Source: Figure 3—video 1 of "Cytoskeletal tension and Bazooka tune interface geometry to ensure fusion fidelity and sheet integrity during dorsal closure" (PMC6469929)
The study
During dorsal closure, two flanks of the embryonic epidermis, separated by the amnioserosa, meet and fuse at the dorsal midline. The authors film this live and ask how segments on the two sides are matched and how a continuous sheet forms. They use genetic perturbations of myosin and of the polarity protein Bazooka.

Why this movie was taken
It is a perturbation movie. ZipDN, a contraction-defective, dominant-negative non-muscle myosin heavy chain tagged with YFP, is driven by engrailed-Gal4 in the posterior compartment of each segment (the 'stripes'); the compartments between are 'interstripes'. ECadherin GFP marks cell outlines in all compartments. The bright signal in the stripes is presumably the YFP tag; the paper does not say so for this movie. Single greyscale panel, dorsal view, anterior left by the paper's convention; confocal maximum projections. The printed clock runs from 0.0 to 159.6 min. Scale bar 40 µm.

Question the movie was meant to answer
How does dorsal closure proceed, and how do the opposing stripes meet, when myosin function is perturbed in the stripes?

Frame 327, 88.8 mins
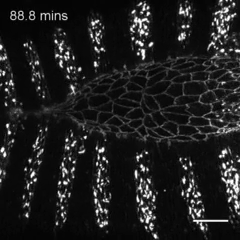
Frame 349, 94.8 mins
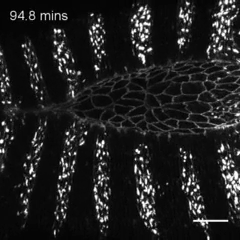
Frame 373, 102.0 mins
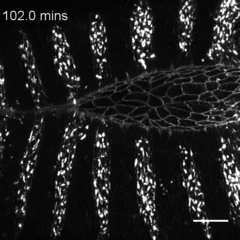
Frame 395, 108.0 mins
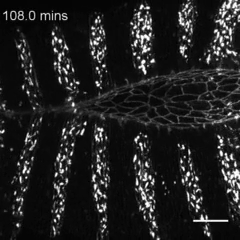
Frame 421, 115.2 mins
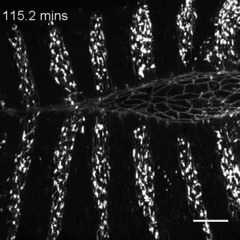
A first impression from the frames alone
Discrete puncta appear in a supposedly unlabelled interstripe and spread into a dorsoventral row. Frames: one small dot is visible in this interstripe at about 85 min. More appear near the sixth stripe's edge by 94–98 min, reaching about six or seven by 117–122 min. They keep a recognisable arrangement for tens of minutes, change from a compact cluster to a row parallel to the stripes, and end nearer the seventh stripe. Similar faint dots show up in other interstripes late on. The notes do not mention them. Inference: they could be late transgene expression in a few anterior-compartment cells, aggregates in cells that left the sixth stripe, sensory-organ or other subepidermal cells, haemocyte cargo or autofluorescent granules. The stable arrangement favours material held in a tissue over freely wandering haemocytes; the row may simply report stretching of the interstripe. Expression here would weaken the assumption that interstripes are transgene-free.

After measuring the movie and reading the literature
Bright dots drift across an unlabelled fly segment
While a fly embryo closes its back, about seven bright specks appear one after another in a skin band thought to lack the bright mutant myosin, and at least six of them shift slowly together towards the tail relative to the surrounding skin; what carries them is not known.

What could not be tested comes first: a grey maximum projection gives no depth, cannot separate YFP from GFP and shows no carrier cell, and there is no second ZipDN movie. The drift rests on one interstripe of one embryo.

The dots are real. In the lower-flank interstripe between the sixth and seventh stripes, the first appears at about 84 min mid-band, others by frame 368 and one at 428. Seven were tracked; six last to the end. Background is steady.

The first reader's lean, that they are held in the tissue and the row reports stretching, fails. From frame 372 to 500, 6 of 6 dots move posteriorly by 5-10 px. Dot-masked epidermal texture averages -0.1 +/- 1.2 px over 32 patches, with a largest value of +3.2. I tested the tracker: injected drifts of +7.5 and -7.5 px return +7.0 and -7.2. Stripe points mostly stay put in AP and stretch about 1.1-1.2-fold, while the dots spread 1.86-fold. Against this, the seventh dot moves within the tissue scatter, unmasked patches near dots also move, and texture scatter widens by frame 578.

The dots are probably YFP-ZipDN. Fig 4D shows specks in the GFP/YFP channel, apart from ECadherin, in interstripes of 2 of 2 ZipDN embryos and 0 of 1 control. The live actin-GFP control has 0-1 dots per frame against 43-50, and injected dots of amplitude 30 or more are found there in at least 37 of 40 trials, though none of amplitude 20. Display scaling differs, and the Fig 4D embryos were chosen for fusion defects.

My reading is YFP-ZipDN particles in subepidermal cells or phagocytes moving independently of the epidermal sheet (about 55%). This is inference. Late expression in interstripe cells and uptake by epidermal neighbours remain live. One rounded haemocyte is unlikely: the row ends about 40 um long and moves about 0.2 um per min.

The paper shows specks in Figs 3B and 4D but the passages read do not mention them. Fig 5 supplement 1 and the reporting form add nothing. The nearest paper opened, on mixer cells that switch on Engrailed, concerns leading-edge cells that join the stripe. What is left as new is the dots and their drift in this one band. It is modest: stray tagged aggregates would be ordinary, and the paper's widths are measured at the leading edge, away from them. The decisive test is the original z-stack with a haemocyte marker and spectral separation, and a neutral YFP control.

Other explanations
1. Late transgene expression in interstripe epidermal cells, about 17%. For: staged onset, brightening, YFP-channel specks, mixer cells as precedent. Against: 6 of 6 dots leave the local texture; mixer cells are at the leading edge; no lit outline.
2. Aggregates shed by stripe 6 and taken up by neighbouring epidermis, then moved inside cells, about 20%. For: one dot of seven starts at the stripe edge; specks are YFP-like. Against: the first starts mid-band; the shift probably exceeds one narrow cell (inference).
3. ECadherin-GFP-marked sensory organs or autofluorescence, about 5%. Against: near absent in the control carrying ECadherin-GFP; Fig 4D specks are not in the ECadherin channel.
4. Objects rising into the projected depth: explains onset only; not separable from the leading reading.
5. Tracking, compression or gain artefact, about 3%: steady background and injected-drift control speak against it.

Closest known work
PMC2882433 (Gettings 2010; passages opened), nearest: anterior groove cells switch on Engrailed and enter the posterior compartment. Same: late Engrailed outside its domain. Differs: one cell at the leading edge that joins the stripe; here several dots away from the edge that drift towards the next stripe. New here: only the dots and their drift.
PMC7612538 (passages opened): macrophages carry several fluorescent corpses while highly motile; same cargo idea, other tissue, fast.
PMC5714436 (passages opened): haemocytes leave collagen IV puncta; other material and site.
PMC2830251 (passages opened): haemocyte imaging methods.
PMC5383858 (abstract only): ectopic epithelial Gal4 activity, neural drivers.

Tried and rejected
Row formed by stretching: rejected (1.86-fold against about 1.1-1.2-fold). Unmasked texture tracking followed dots and was redone with masking, then checked with injected drift. Backward extrapolation of intensity runs into stripe 6 for three dots; not used. Dot counts per interstripe include edge specks; only supportive. Drift of the seventh dot is not claimed. Searches found no report of these dots.

